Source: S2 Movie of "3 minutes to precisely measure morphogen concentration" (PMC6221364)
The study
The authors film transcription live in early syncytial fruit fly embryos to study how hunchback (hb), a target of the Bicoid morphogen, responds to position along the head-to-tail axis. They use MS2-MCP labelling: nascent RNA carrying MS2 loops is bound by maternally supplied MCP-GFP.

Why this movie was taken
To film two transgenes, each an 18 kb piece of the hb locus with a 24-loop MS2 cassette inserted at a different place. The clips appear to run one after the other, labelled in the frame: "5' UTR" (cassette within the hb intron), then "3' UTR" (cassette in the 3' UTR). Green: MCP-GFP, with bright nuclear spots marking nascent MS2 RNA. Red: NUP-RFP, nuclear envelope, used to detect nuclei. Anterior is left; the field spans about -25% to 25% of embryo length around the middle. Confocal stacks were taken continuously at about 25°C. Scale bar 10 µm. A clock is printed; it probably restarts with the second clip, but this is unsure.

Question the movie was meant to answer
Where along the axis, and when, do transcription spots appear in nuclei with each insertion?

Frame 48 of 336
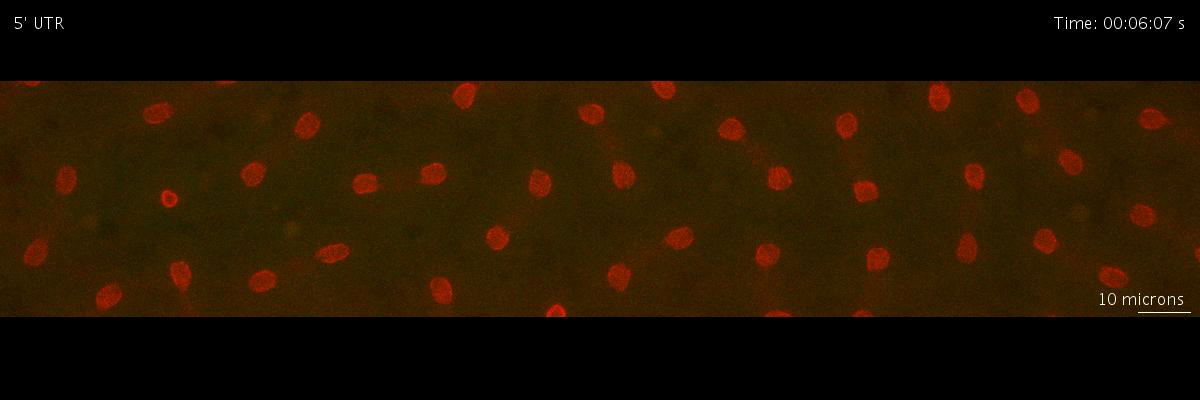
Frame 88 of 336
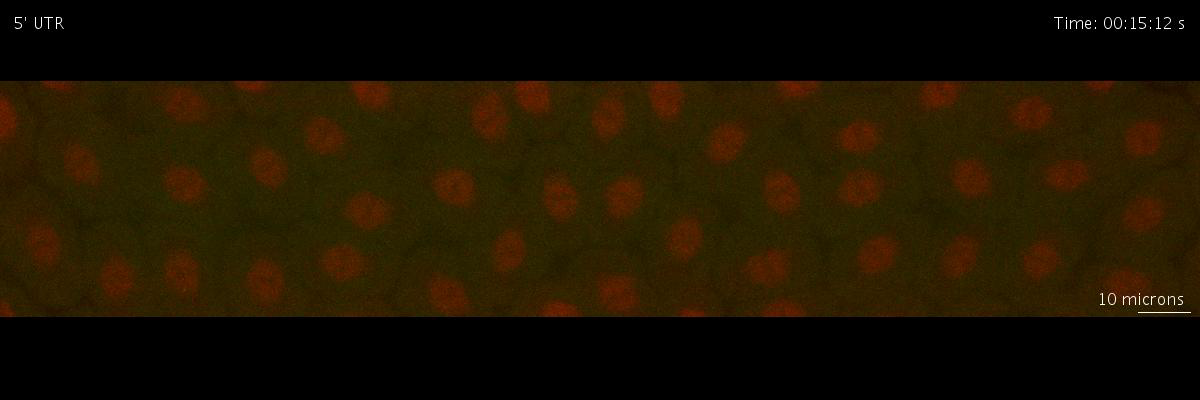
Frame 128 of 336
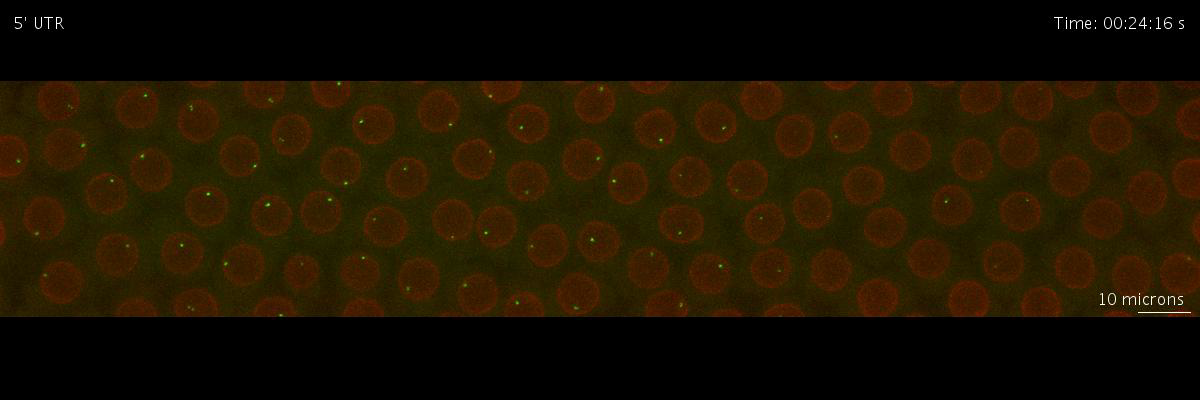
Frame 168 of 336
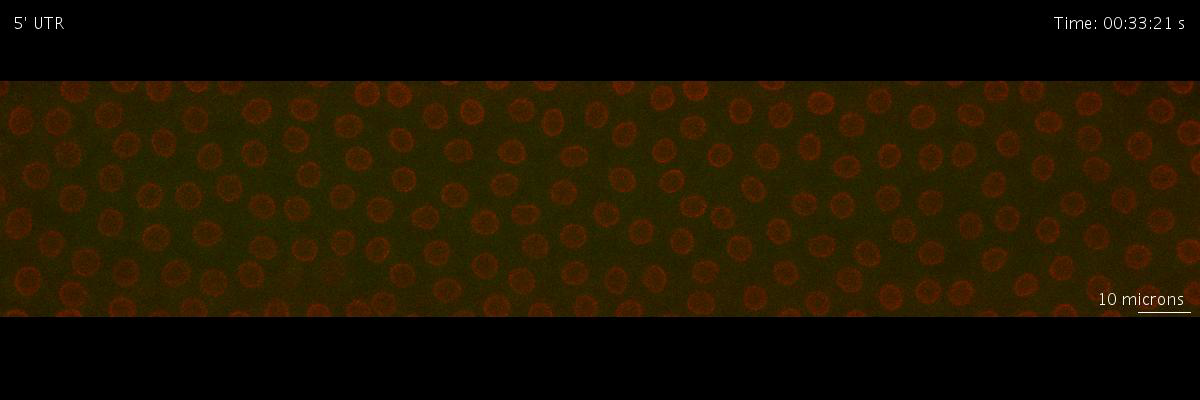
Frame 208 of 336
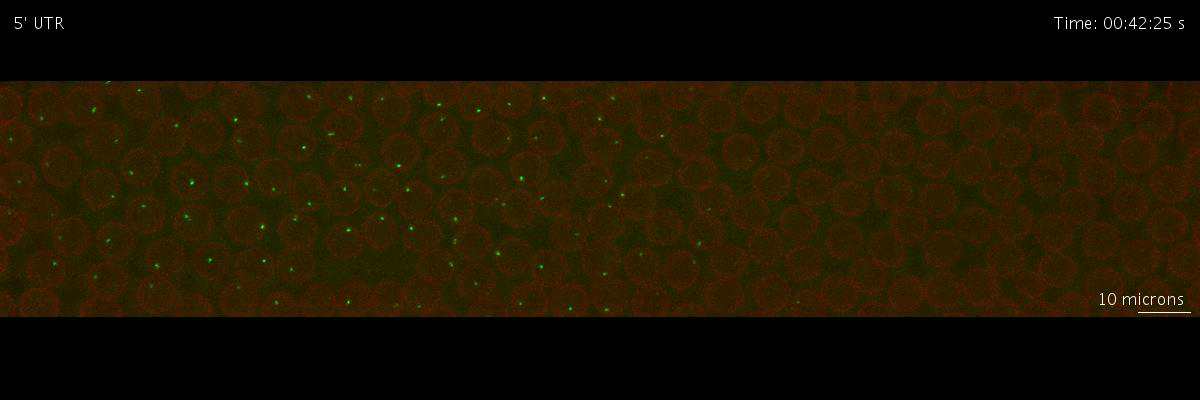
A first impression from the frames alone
Posterior hb loci fire until mitosis in cycle 11, then only briefly in cycles 12 and 13. Seen: in probable cycle 11 most posterior nuclei gain dim MCP-GFP spots that last until mitosis. In cycle 12 about 10-12 of 29 posterior nuclei fire and go dark before division with envelopes still intact. In cycle 13 scattered posterior firing ends within about two minutes, and the limit then holds about 6% of embryo length behind the middle. Inference: the border is made partly by ending firing that Bicoid supports poorly, as well as by switching anterior loci on. A uniform activator such as Zelda, acting at hb or at sites inside the MS2 cassette, could allow the early firing; its weakening, or arriving repressors, could end it. The cause is not visible, and only one embryo is shown.

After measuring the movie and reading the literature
Posterior reporter spots end minutes after each mitosis
In the one fly embryo filmed with the 5' reporter, 24 of 25 gene-activity spots tracked in the rear part of the field were gone within about eight minutes of the preceding division in three successive cycles, so they seem to last until mitosis in the shortest cycle largely because that cycle ends then.

What cannot be tested comes first: there is one 5' embryo, no same-construct control without Zelda-like sites, and no bicoid or repressor mutant. The cause of the shut-off is untested.

The first reader saw posterior spots last until mitosis in cycle 11 but end early in cycles 12 and 13, and suggested that ending such firing helps make the hunchback border.

The pattern is there. Beyond about 8% of embryo length behind the middle, spots peak at 7 of about 12, 25 and 46 nuclei in the three cycles. They are dim but above noise, nuclear, and followed over several frames. Anterior spots persist in the same frames.

Timing from sister separation changes the reading. Interphase lasts about 436, 586 and 953 s. Tracked posterior spots end by 463 s (8 of 8), 477 s (8 of 8) and 449 s (8 of 9). Cycle 11 therefore need not behave differently: its interphase ends at about the time posterior firing stops anyway. Only cycles 12 and 13 show this independently, 16 of 17 tracks. Anterior firing stretches with interphase, to about 476, 612 and 994 s.

Several measurements speak against a strict timer. Median stops drift earlier, 436, 422, 395 s, and the cycle-13 half-maximum window closes at 381 rather than 436 s. At x 700-800, nearer the border, tracks run to 599 and 831 s. One faint track appears late in cycle 13, where posterior spots are also dimmest. The zone was chosen after looking.

Why the loci fire is largely answered by the source: posterior expression needs Zelda, the cassette carries 36 putative Zelda sites, and an untagged 18 kb locus is nearly silent there in cycle 11. In the deltaZelda movie 7 of 58 sampled frames have 1-3 unverified posterior detections. So the reader's cassette guess is well supported, while a role in the normal border is not.

Why firing stops is inference. Zelda clusters peak a minute after mitosis and decline, and polymerase clusters disperse within minutes; but Zelda clusters stay detectable, and accumulating repressors would suit the earlier stops and falling fraction.

The nearest paper opened is the source itself, which calls the older reporter's posterior expression more transient but plots time only for deltaZelda. Fig 3, the figure for this experiment, is fixed cycle 11. The 2013 report and the supplementary PDFs were not read. I score it a new case of a known kind: a timing detail of a reporter artefact in one embryo.

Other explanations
1. Accumulating posterior repressors. For: fraction firing falls 58 -> 28 -> 15%, stop medians drift earlier (436, 422, 395 s), the cycle-13 window is shorter. Against: drift is small (about 40 s over two cycles) in 8-9 tracks per cycle. About 0.3; not excluded.

2. Self-limiting polymerase burst after mitosis at weakly driven loci. For: dBrd4 and RNAPII clusters disperse within 5 min in interphase 13. Overlaps with the best explanation. About 0.25.

3. Normal border made partly by ending such firing (the first reader). Against: untagged hb-18kb is essentially silent in the posterior in cycle 11 FISH and deltaZelda shows almost none. Untested for the untagged BAC in cycles 12-13. About 0.05.

4. Loss of sensitivity. Against: anterior spots stay bright, rims in focus, green background steady. For: posterior spots are dimmest in cycle 13 (24 units against a noise ceiling of 12-15), so early disappearance there may be partly a threshold effect. About 0.1.

5. Specks or noise. Against: nuclear, 3-12 frames long, appearing with anterior onset. Below 0.02 for the group; the late faint cycle-13 track could be noise.

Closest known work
Nearest opened: PMC6221364 (the source). Same: posterior MS2 expression, Zelda/cassette cause, 'more transient' in the posterior for the older reporter. Left as new: the stop times and falling fraction for the 5' BAC in one embryo.

Lucas et al 2013 (original hb-MS2): not opened; known only through the source. It may contain the timing; main gap in the novelty check.

PMC8975551 (passages): Z6 reporter strongly expressed along the whole axis, kymographs in a supplement not seen; hb-P2 in vk33 has a transient 'surge' in nc13. Different constructs.

PMC10415302 (passages): Zelda clusters peak about 60 s after mitosis, then decline; dBrd4 and RNAPII clusters disperse within 5 min in interphase 13. No posterior hb reporter result in the passages read.

PMC3639989 (passages): hb P2 transcription shuts off minutes into cycle 14 but persists to mitosis earlier. Same kind of shut-off; different place and cycle.

PMC7738189 (passages): hb P2-MS2 active along the embryo in nc13, lost posteriorly without Zelda; does not analyse the off time.

PMC5152799 (passages): no posterior timing in the passages read.

PMC6281682 and PMC9667882: search results only.

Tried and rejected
- Plain spot counts at 6 SD: swamped by compression noise and frame edges; replaced.
- First nucleus tracking: false nuclei in the black bar and under-segmented cycle 13; replaced by spot tracks and a separate nucleus count. Posterior stop times are similar in both, not identical.
- Frozen or repeated frames: none. First script failed on a missing module.
- Correction to my first draft: I gave the cycle-11 median as 439 s (it is 436 s), called the late cycle-13 signal single-frame only (it is also a 3-frame track), and gave S3 posterior counts as 0-2 (one sampled frame has 3).
- S3 (every third frame, 58 sampled): detections at x>=800 in 7 frames, 1-3 each, mostly frames 173-182; not checked by eye, so not a perfectly clean negative.
- S1 Zelda heterozygote: 0-4 per frame at x 600-800, one detection beyond 800; too few to time. Germline clone not measured. Thresholds were not tuned for these movies; anterior spots are the positive control.
- Spots per anterior nucleus slightly exceed one in cycle 11 (16 of 15), so percentages are approximate.

